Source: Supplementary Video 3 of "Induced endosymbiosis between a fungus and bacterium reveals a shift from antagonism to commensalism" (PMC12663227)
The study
The authors use fluidic force microscopy to inject a free-living bacterium, Ralstonia pickettii, into the cytosol of young germlings of the fungus Rhizopus microsporus (NH strain, which naturally has no bacterial endosymbiont). The injected fungus is grown on agar, its asexual spores are harvested, and spores with bacterial fluorescence are separated by flow sorting.

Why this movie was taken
It follows spores harvested after injection once they are placed in liquid growth medium. It is a single field of view, an overlay of brightfield (grey) and the mCherry signal (red), both shown as contrast-adjusted 2D projections of z-stacks. Red marks the mCherry-expressing R. pickettii; the fungus itself is unlabelled and seen in brightfield. The printed clock runs from 0.00 hours to 13.00 hours in the last usable frame. Scale bar 20 µm. The exact sorted fraction and the passaging round are not stated for this movie.

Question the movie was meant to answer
What happens over time to individual spores, and to the bacterial signal associated with them, in growth medium?

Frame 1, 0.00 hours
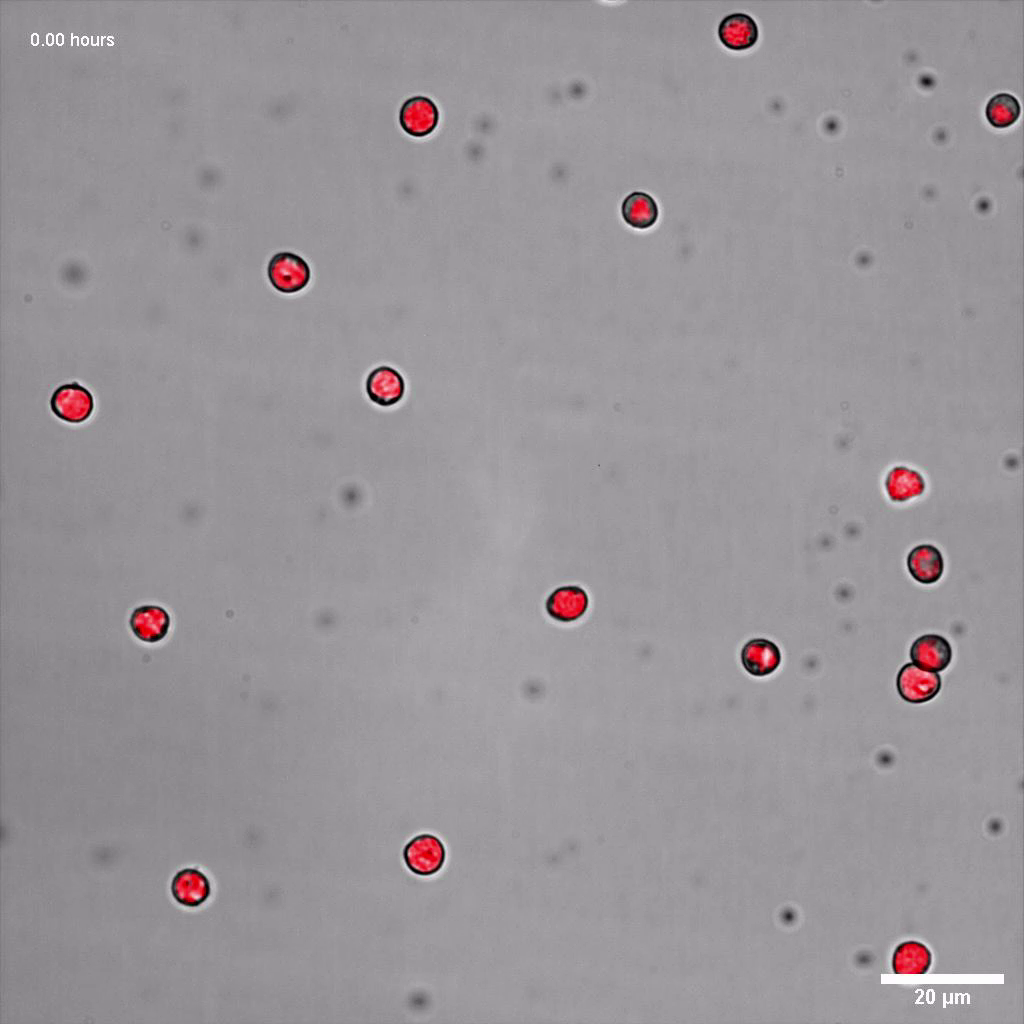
The system is a dormant fungal spore with bacteria enclosed in its cytoplasm. Asexual spores of *Rhizopus* are walled, usually multinucleate cells packed with reserves. In nutrient medium they normally take up water, restart metabolism, swell evenly for several hours, then break symmetry and push out a germ tube. In naturally symbiotic *R. microsporus*, adapted *Mycetohabitans* bacteria pass to the next generation inside such spores. *R. pickettii* usually lives free in soil and water, but one clinical *R. microsporus* isolate carries it naturally in both spores and hyphae (PMC8926845), so the partnership is possible. The NH strain and this free-living bacterium have no shared history, so the movie tests whether a spore that inherited it can still germinate, and whether the bacteria persist, multiply, are lost or overrun their host.

At the start the spores are ungerminated: separate, compact cells about 6–7 µm across, with no germ tubes. All 17 or so carry mCherry signal, as expected if they were sorted for fluorescence, but the load differs: bacteria appear to fill most of the interior in some and only a patch in others. The signal lies within the spore outlines, suggesting internal bacteria, although a projection cannot by itself exclude bacteria on the surface. mCherry is also stable, so it does not prove viability. One spore is angular and lacks the dark wall outline of its neighbours; it may be damaged or simply at another depth.

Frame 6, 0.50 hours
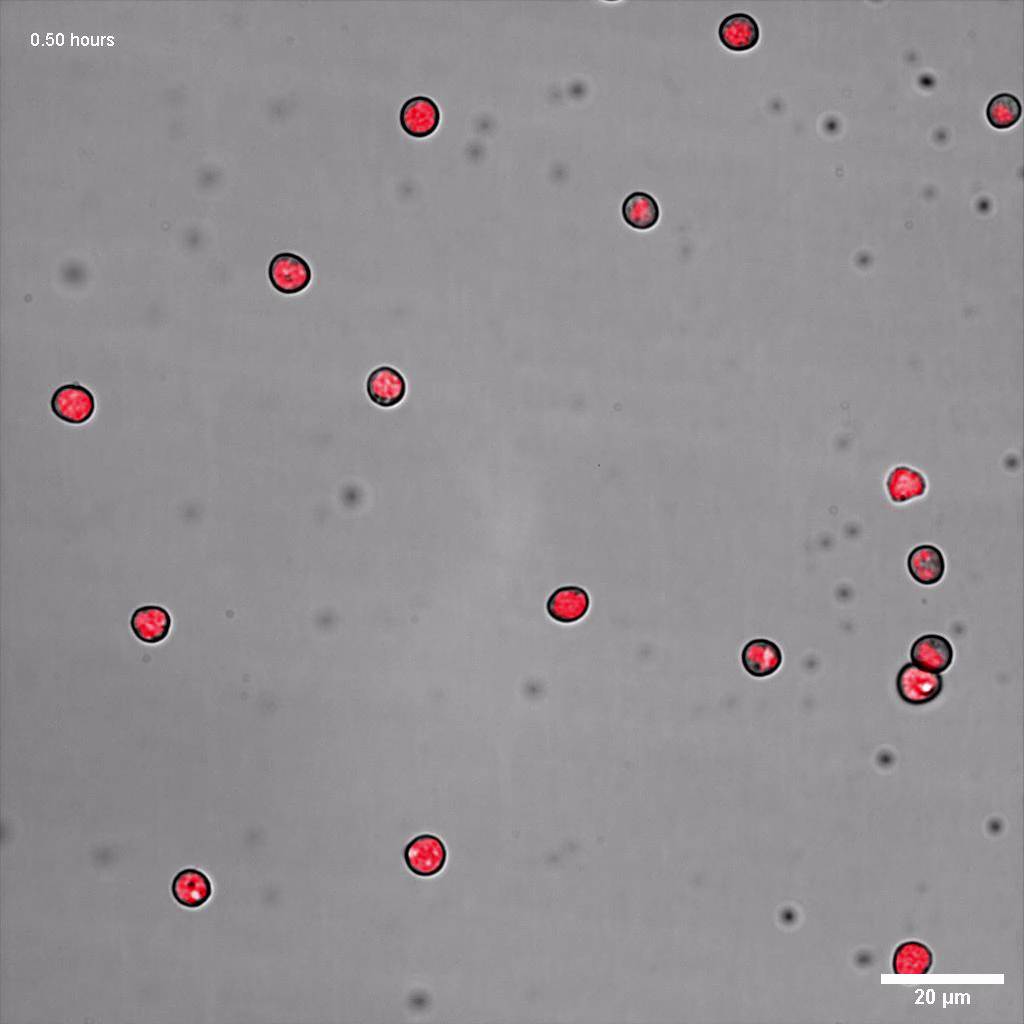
The spores are still in the lag before germination. In this first half hour they are probably taking up water and restarting metabolism, but none has pushed out a germ tube. Any gain in diameter is too slight to call swelling, which fits the hours that *Rhizopus* spores usually need before they polarise.

The interior is less static than the outline. In several spores the mCherry pattern has rearranged while the wall stayed put: in the lightly loaded spore just above the touching pair, a diffuse signal has resolved into a few separate patches. Bacteria may be shifting as the cytoplasm rehydrates and loosens, although slight rotation of the spore or a change in focus would look similar. No spore shows a clear gain in bacterial load, and no mCherry-labelled bacteria appear in the medium, so there is no evidence yet of multiplication or escape. The angular spore remains angular and strongly labelled, so it shows no recovery so far.

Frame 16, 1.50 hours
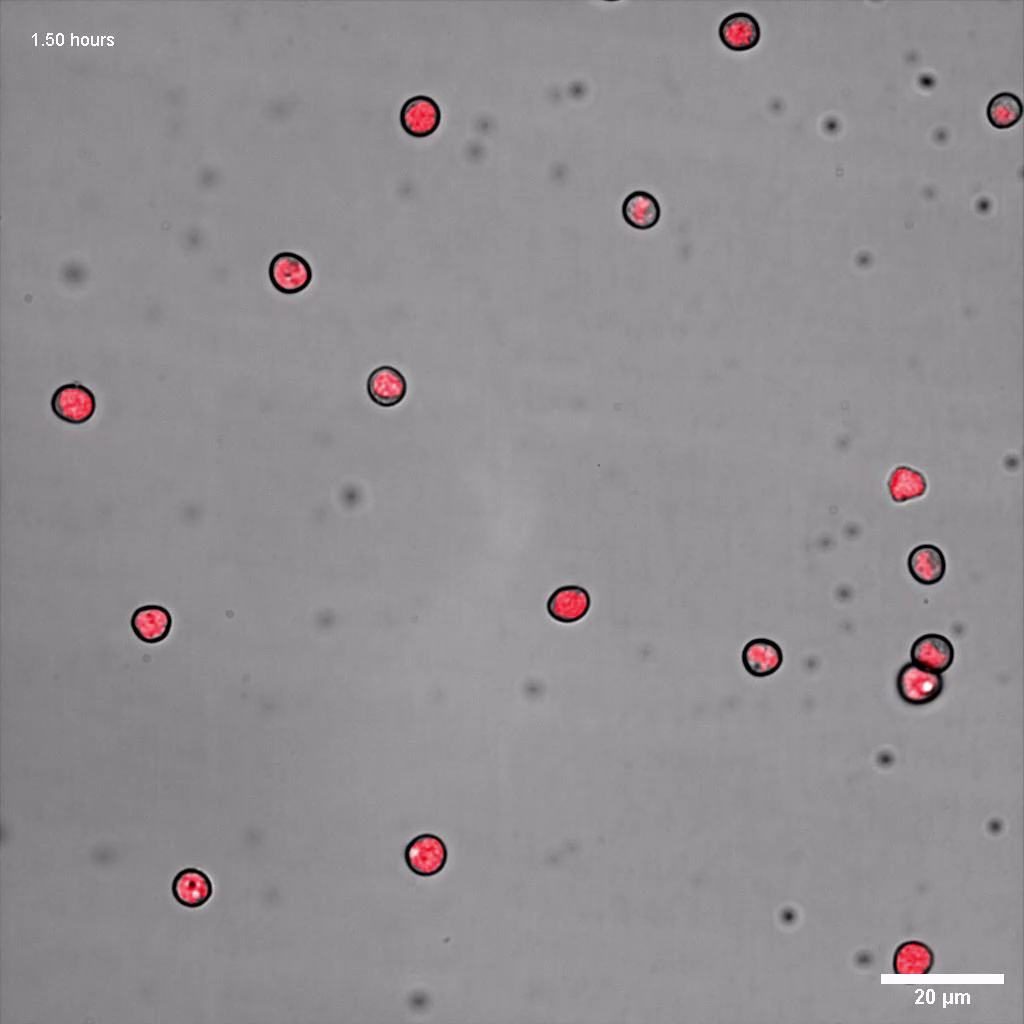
The spores are still in lag at 1.5 hours: they are the same size, and none has polarised or put out a germ tube. This is still early for *Rhizopus*, so it does not yet show that the bacteria are impairing germination.

Inside the walls, the mCherry signal keeps shifting without a consistent direction. In the lightly loaded spore above the touching pair, the separate patches have blended into a broader zone on one side. The patchiness noted earlier was therefore probably a passing fluctuation, not a step in cytoplasmic loosening. This spore's slightly oval outline kept its orientation, so rolling is a less likely cause, but small movements of the contents and focus changes both remain possible.

Differences in load between spores persist, with no clear multiplication or release of labelled bacteria. The signal dims by about a tenth in the well-filled spores over this hour, as bleaching would cause, but by about a quarter in a few others, including the lower member of the touching pair, so some of these may already be losing label. The other bacteria may be held in check by a still largely dormant cytoplasm, but stable mCherry cannot separate quiescent cells from dead ones. The angular spore is unchanged.

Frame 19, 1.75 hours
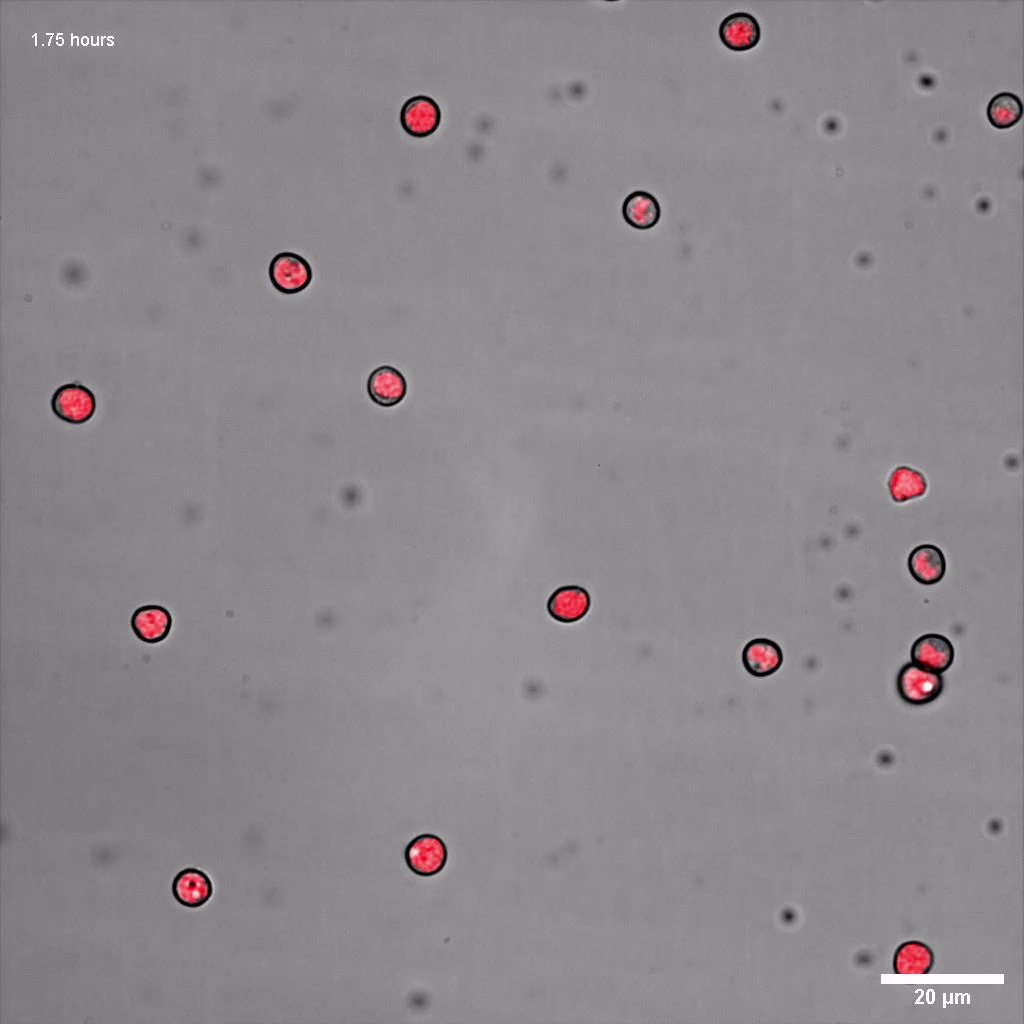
The spores remain in lag, with no measurable swelling, polarisation or germ tube over these 15 minutes, and the labelled bacteria have neither clearly multiplied nor escaped. So short an interval says little about how the bacteria affect germination.

Each spore's interior keeps its broad layout while the fine mCherry pattern shifts. In the spore above the touching pair, the signal still occupies one side and only its internal texture changes; the upper spore of the pair likewise keeps a bacteria-poor region opposite its labelled one. The bacteria therefore seem to jostle locally without spreading through the cytoplasm. Crowded reserves, vacuoles or nuclei probably limit their movement, though none of these is labelled. Small dark or bright bodies in several spores also stay in place and may be lipid droplets or vacuoles, which suggests that there is no vigorous cytoplasmic streaming yet. The angular spore is unchanged.

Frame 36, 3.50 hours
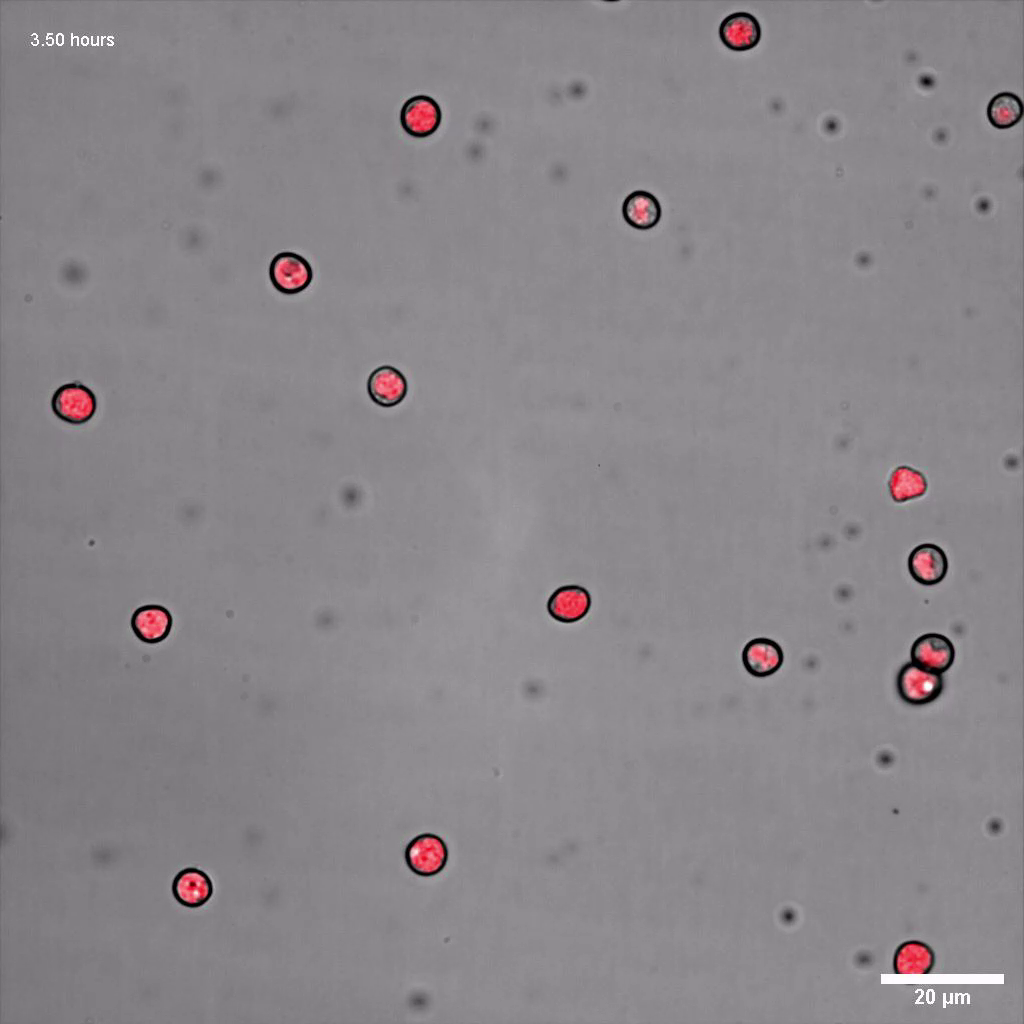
The spores remain in lag at 3.5 hours: all 17 are still compact, with no polarisation or germ tubes. A few outlines may be marginally wider, but by only about 0.2 µm at most, within focus error, so this is not convincing swelling. In other *Rhizopus* cultures, spores in rich medium are often visibly swollen by about this time; *R. delemar* completes its swelling in 4–6 hours (PMC6158513). The delay could therefore be an early sign that the bacteria burden the spore, but sorting stress, medium or temperature could also slow germination, and there are no bacteria-free spores here for comparison.

The bacteria keep rearranging within the same territories. In the upper spore of the touching pair and the one above it, the mCherry pattern changes shape while a bacteria-poor region persists, so the cytoplasm still seems to be compartmented and not mixing freely. No spore gains signal, but the loads are beginning to separate. Well-filled spores have lost only a few per cent since 1.75 hours, whereas a thinly loaded spore at the field's edge has lost about a third, and the lower touching spore and the spore beside the pair about a sixth. Bleaching should fade all alike, so some spores may be losing or breaking down their bacteria. No labelled bacteria appear in the medium, and the angular spore is unchanged.

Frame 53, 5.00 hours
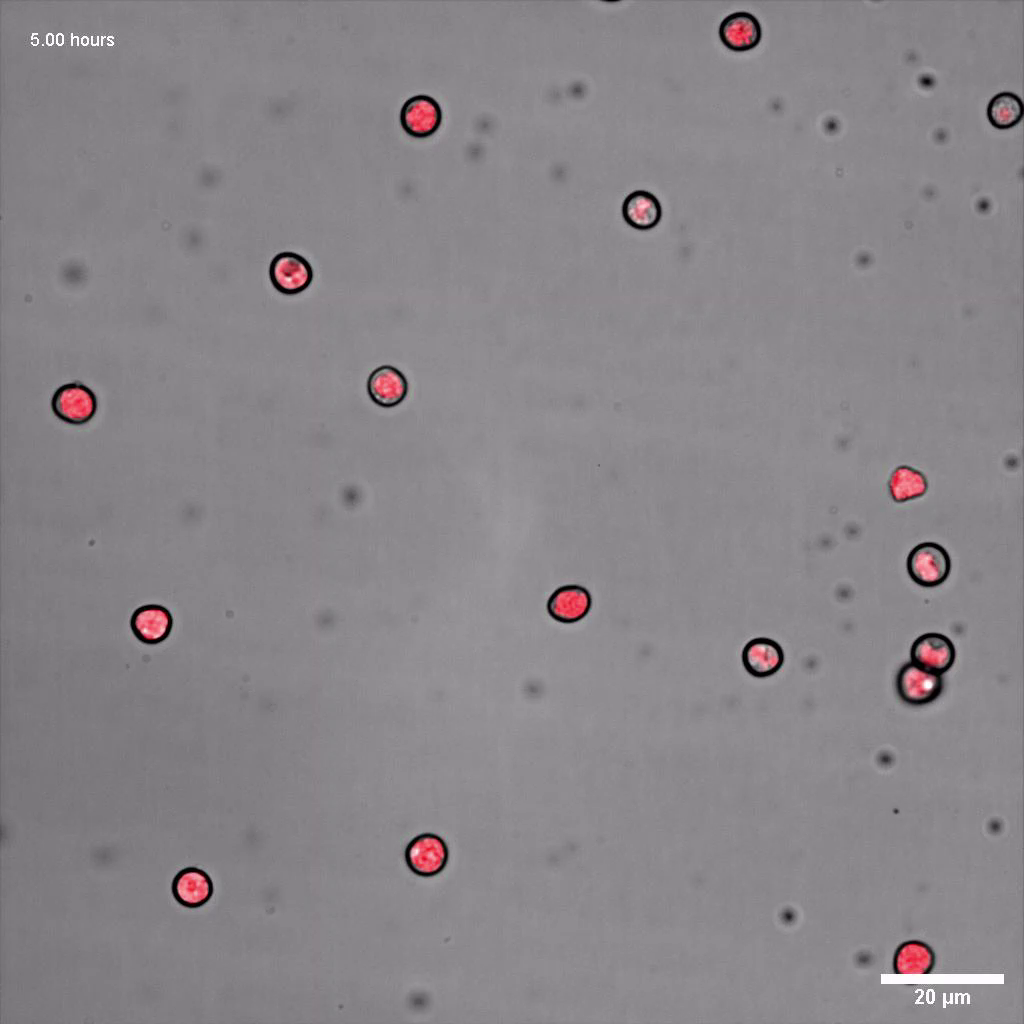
One spore is now leaving lag: the partly loaded one just above the touching pair has swollen evenly and become rounder, widening gradually from about 6.4 to 7 µm while its neighbours kept their size. If it is roughly spherical, that is a quarter to a third more volume. The spore is probably taking up water as it mobilises reserves, with its wall loosening or being rebuilt to allow isotropic growth. Passive swelling is possible, but its late onset in a single spore favours renewed metabolism. It has no germ tube yet.

Its bacteria remain on one side beside a bacteria-poor region, so they have not multiplied enough to fill the added space. Carrying labelled bacteria therefore does not prevent early swelling. A light load might help, but other partly loaded spores have not swollen, so one case cannot show this.

The other spores, including the angular one, remain in lag, with no clear release of bacteria. "Stalled together" no longer describes every spore.

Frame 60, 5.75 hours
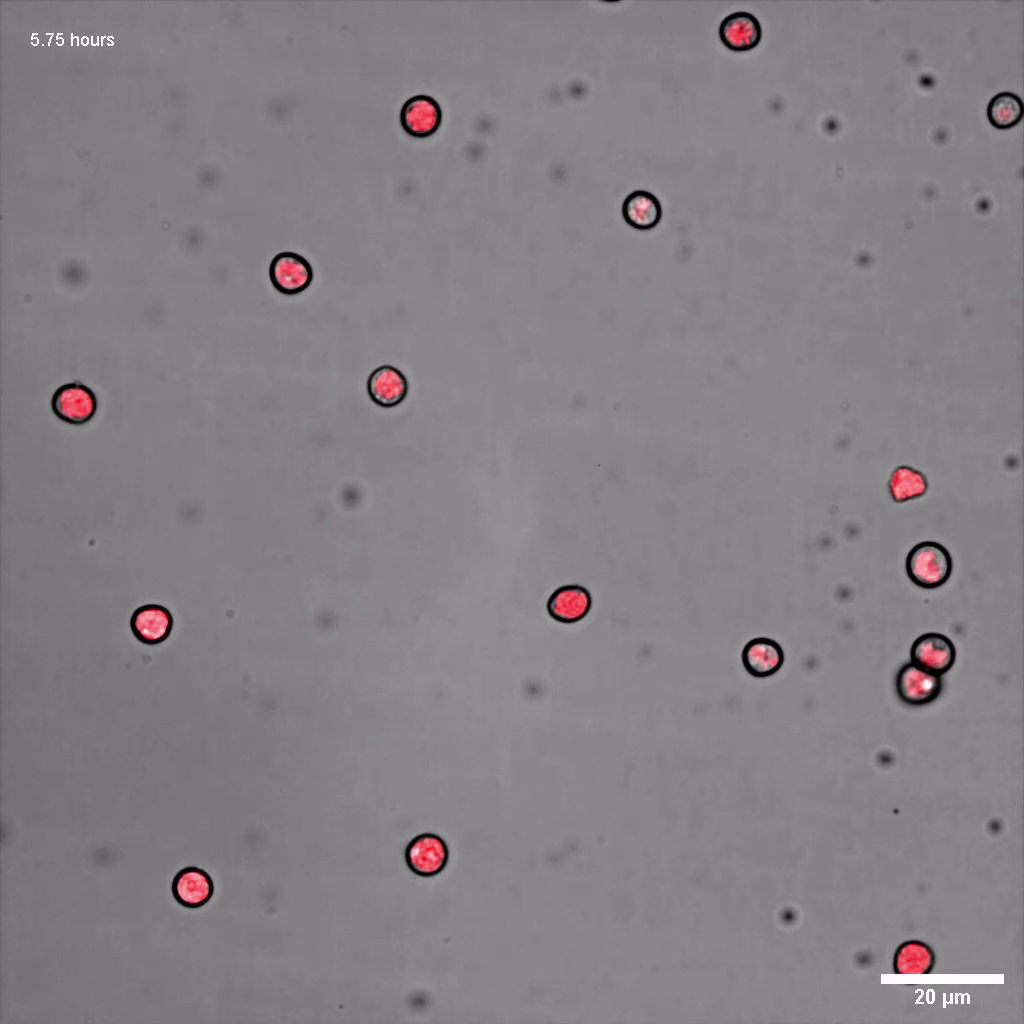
The spore above the touching pair is still swelling evenly, from about 7 to 7.3 µm, or roughly an eighth more volume if spherical. Continued growth over 45 minutes while its neighbours hold their size strengthens the case for renewed metabolism, probably with water uptake and wall remodelling. It stays round, with no germ tube, so it has not visibly polarised.

Its bacteria now form a broader, paler central zone, and the bacteria-poor region has shrunk toward one edge. The total mCherry signal from this spore rises by about a quarter to a third, while well-loaded neighbours stay level. Some bacterial multiplication is possible, but bacteria that were stacked and are now spreading out in an expanding, perhaps more fluid cytoplasm would also give more projected signal.

In a well-loaded, unswollen spore on the far side of the field, a dark body has faded and mCherry signal now covers its place. A vacuole or reserve body may have moved or been consumed, although tilt or focus could also explain it. The other spores, including the angular one, remain in lag, with no clear bacterial escape.

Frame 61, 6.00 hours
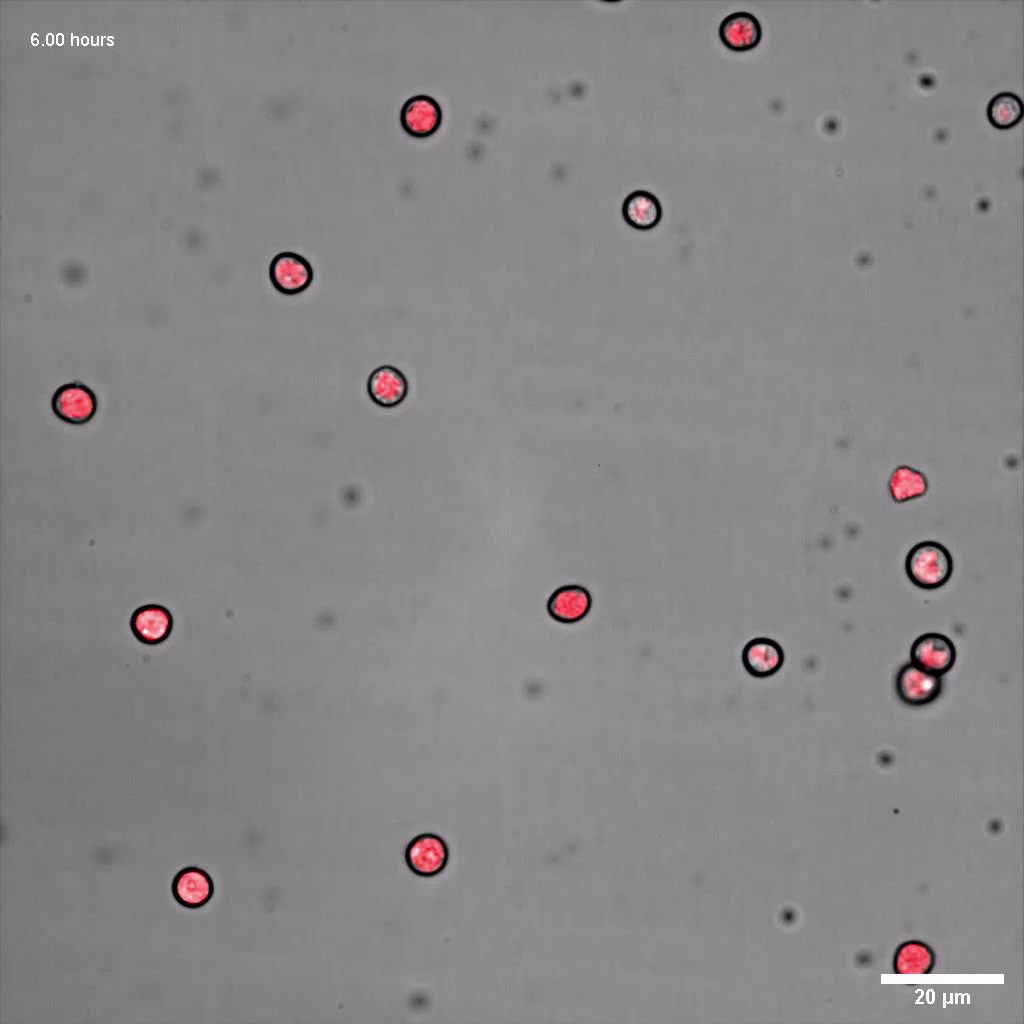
The swelling spore above the touching pair is still rounded and unpolarised. It has widened by another 0.1 to 0.2 µm, which is small for 15 minutes but continues the steady trend since 5 hours. Even growth of this kind suggests wall material is still being added or loosened around the whole surface, with no single growth site chosen yet.

Its bacteria have regrouped into an uneven central cluster, leaving labelled-poor cytoplasm along much of the edge. The broader, paler zone at 5.75 hours was therefore probably a momentary arrangement and not the start of steady spreading. As the bacteria cluster, the total mCherry signal drops back by about a tenth, although it stays above its level at 5 hours. The projected signal thus partly follows how tightly the bacteria are packed, and it cannot yet show that they are multiplying.

The other spores, including both members of the touching pair and the angular one, remain in lag, with only local reshuffling of their bacteria and no clear escape. Germination is thus still strongly unsynchronised.

